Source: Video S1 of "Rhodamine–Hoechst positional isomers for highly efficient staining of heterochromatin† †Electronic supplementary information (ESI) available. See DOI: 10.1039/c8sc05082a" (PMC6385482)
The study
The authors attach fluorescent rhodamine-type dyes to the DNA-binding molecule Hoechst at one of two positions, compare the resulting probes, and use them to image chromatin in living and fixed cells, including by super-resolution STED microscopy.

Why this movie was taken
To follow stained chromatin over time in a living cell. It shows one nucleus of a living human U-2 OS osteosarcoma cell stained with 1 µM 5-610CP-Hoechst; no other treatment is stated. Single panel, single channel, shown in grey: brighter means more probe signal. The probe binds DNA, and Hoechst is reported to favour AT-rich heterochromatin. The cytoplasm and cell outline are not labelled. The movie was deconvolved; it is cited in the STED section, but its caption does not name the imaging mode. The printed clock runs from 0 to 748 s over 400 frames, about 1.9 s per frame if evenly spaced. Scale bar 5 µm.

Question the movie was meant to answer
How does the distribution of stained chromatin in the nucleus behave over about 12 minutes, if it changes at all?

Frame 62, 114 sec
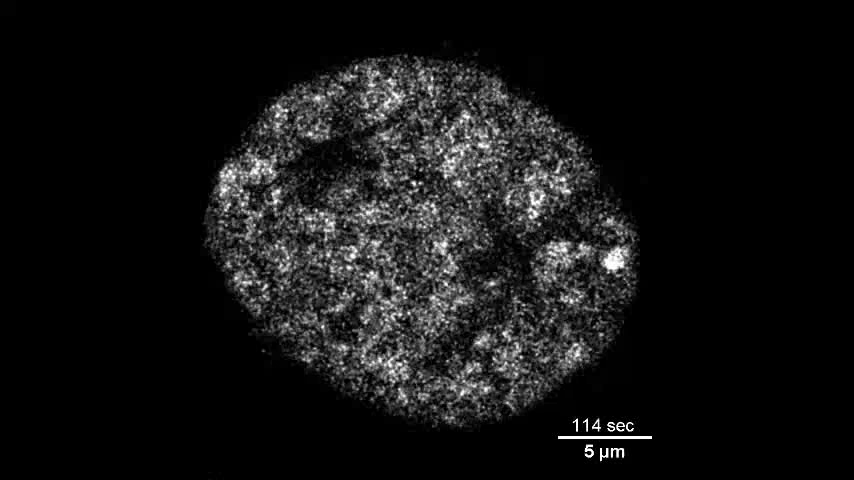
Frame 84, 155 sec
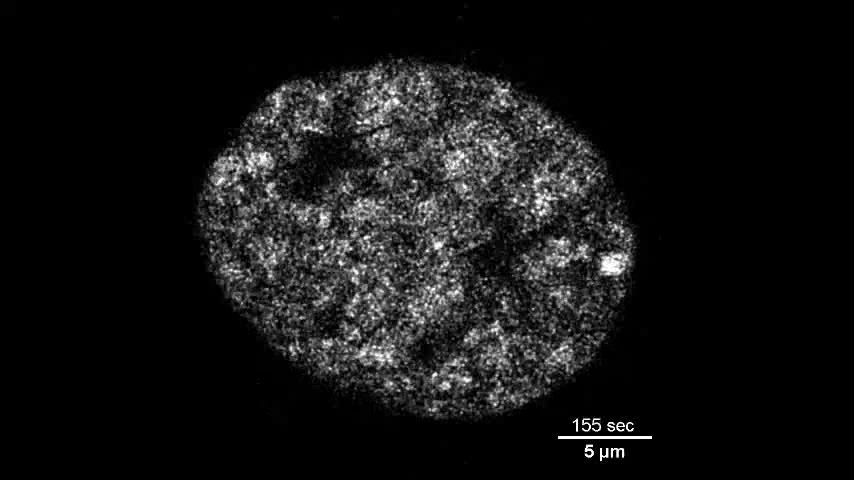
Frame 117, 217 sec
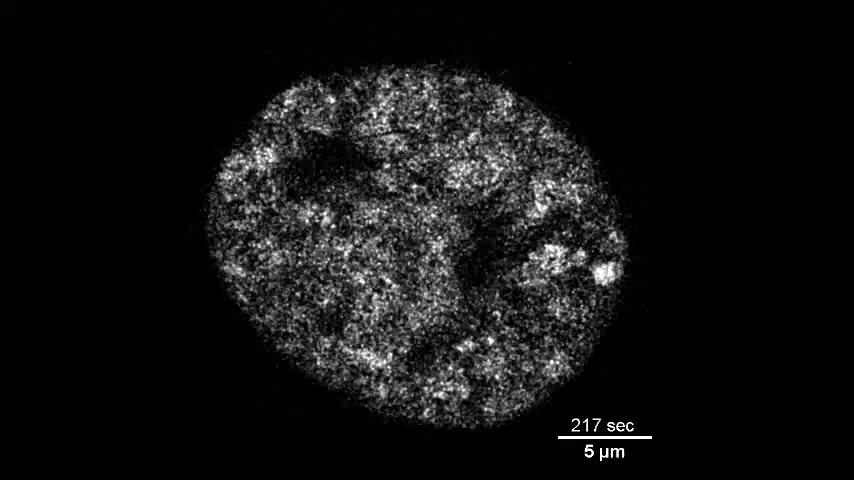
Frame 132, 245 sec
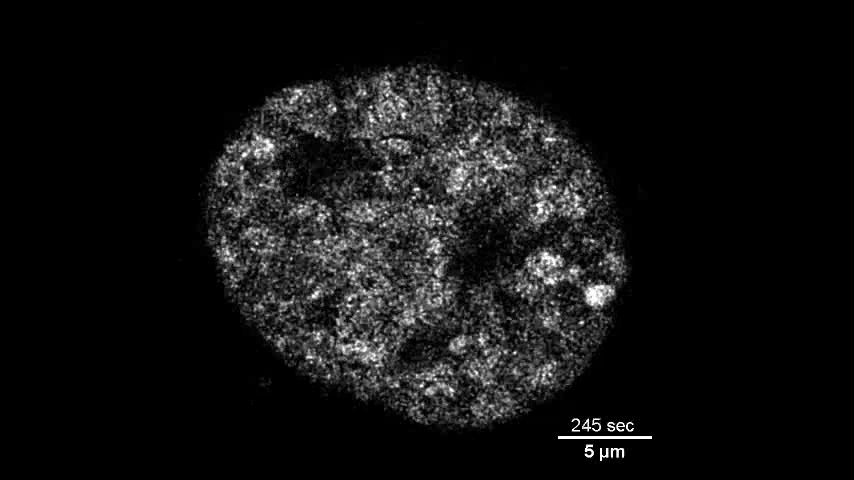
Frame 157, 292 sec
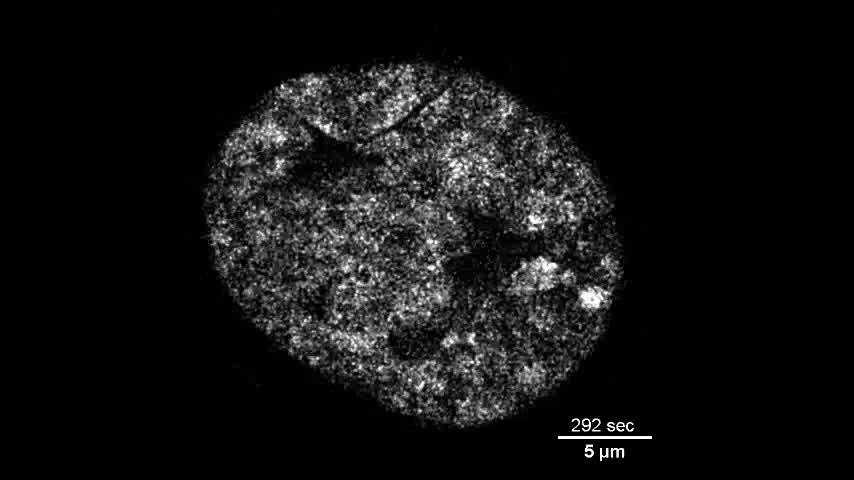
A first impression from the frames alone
A cleft repeatedly disappears and returns along the same chromatin boundary within minutes. Frames: a thin dark cleft is present at about 24-107 s and reaches about 8 µm by 292 s. It is mostly gone by 367 s, returns at 384 s, becomes prongs from about 426 s, and is 7 µm long again at 555 s. The cap on its outer side keeps its place each time, and the first episode comes with a dent in the nuclear outline. Knowledge: nuclei can wrinkle and carry envelope invaginations, and peripheral heterochromatin binds the lamina. Inference: this may be a shallow envelope crease with a mechanical memory, opening and relaxing (or crossing the focal plane) over tens of seconds, with DNA stain alone revealing it. The background does not predict it. A crease reused at a fixed chromatin address would be more interesting than random wrinkling.

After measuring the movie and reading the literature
A crease in a nucleus lengthens and shortens
In one living cancer-cell nucleus, a thin dark crease under a block of DNA at the edge shortens and lengthens over minutes, and one of two returns of its outer part ran along nearly the earlier line, which a stricter test shows only borderline chromatin-wide rarity for.

What could not be tested comes first: no envelope, lamin or microtubule marker and no z-stack exists here, so the membrane nature and the force are inferred. There is 1 nucleus in 1 movie; the other movie is a rotating still.

Nuclei close to division are known to be dented inward, briefly and reversibly. The source paper calls this nucleus prophase in one sentence and mentions no cleft; neither Fig. 3 nor Fig. S11 shows a time course.

The cleft is seen. It is a smooth dark line under a cap of chromatin at the upper rim, visible in raw frames, with a trough about half the nuclear median and a bright cap-side edge. Its inner part exceeds random darkest paths in 57 of 80 windows, 47 of 53 after 256 s, but in 0 of 11 at 116-210 s. It was not gone at 367 s as the reader wrote. Its outer part exceeds them in only 9 of 80 windows (tip 5 of 80), about 4 being chance, though these cluster at 266-341 and 725-744 s. The first opening is clear by eye but passes in one window.

Does it reopen on the same line? In 1 of 2 returns. The final path is dark near 281 s and not in three windows between; no control among 600 matched that, but I chose those windows after viewing. With windows searched automatically, 40 of 816 control sites did as well. Same-line reuse is therefore suggestive, and 'memory' is not shown.

The cap does not keep its place: it moves up to about 1 um inward and slips sideways, while chromatin just inside is steadier. It is also displaced when the outer cleft is weak. A rim dent goes with the second opening, a small notch with the first, and almost none with the third.

An envelope fold is the best reading (about 55%). Local tilt or focus change remains serious: interior brightness and texture do not follow the cleft, but nuclear area does (rho -0.38). A DNA-poor channel is the third option.

The nearest paper opened, PMC10338514, reports transient reversible inward invaginations with dense chromatin beside them in late G2 and early prophase HeLa nuclei. What is left as new is small: a long internal crease in one U-2 OS nucleus whose outer part once returned on nearly the same line. A fast z-stack with emerin or lamin would decide it.

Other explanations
1. A standing fold, or the cap, tilting or moving through the focal plane (about 25%), the reader's own refuting condition. For: one plane; area correlates with the cleft (rho -0.38); cap correlation changes sharply near 240 s. Against: interior brightness, texture and frame-to-frame change do not follow the cleft (rho 0.09, 0.07, -0.05). Local tilt is not excluded.
2. A DNA-poor channel from the nucleolus-like region between chromatin domains, no membrane (about 17%). For: inner part joins the dark region; 40 of 816 other chromatin sites show an equally strong close-and-return. Against: smooth bright-edged arc reaching near the rim.
3. Noise, drift or deconvolution artefact as the whole explanation (about 3%). Against: visible in raw frames and many consecutive windows. The outer part alone passes about as few windows as chance allows, so its exact on/off times are uncertain.
4. Light, dye or DNA damage as the cause of folding: untested, no unlit control. Fluctuations after DNA damage are published (PMC13751303).

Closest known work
Nearest, opened: PMC10338514, HeLa nuclei with emerin-GFP and H2B: localised, transient, reversible inward invaginations in late G2/early prophase, with chromatin signal rising beside them. Same: stated stage, inward, reversible, dense chromatin alongside. Differs: they measure contour dents with an envelope marker; the passages read do not test same-site return. Left as new: a long internal crease, in one U-2 OS nucleus, whose outer part retracts and once returns on nearly the same line.
Opened: PMC13751303, localised nuclear fluctuations of 2-10 min after cisplatin, larger near the centrosome; differs in DNA damage and outline only. PMC12174318, microtubule-dependent invaginations after PARP inhibitor; no same-site return in passages read.
Abstract only: PMC5974750, dynein/microtubule tearing of the envelope. Search listing only: PMC13650492, epithelial nuclear wrinkles.

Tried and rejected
Claim that the inner part never closes: dropped, 0 of 11 windows above control at 116-210 s. Claim that no control matches the same-path return: held only with windows chosen after viewing, failed with automatic windows. 'Cap keeps its place': rejected. Dent as a marker of every opening: rejected, absent at the third. Whole-nucleus ridge occupancy: rings round bright spots score as high. Global focus: three of four measures show no link, area does. First registration gave no output; a ridge script failed and was rewritten.

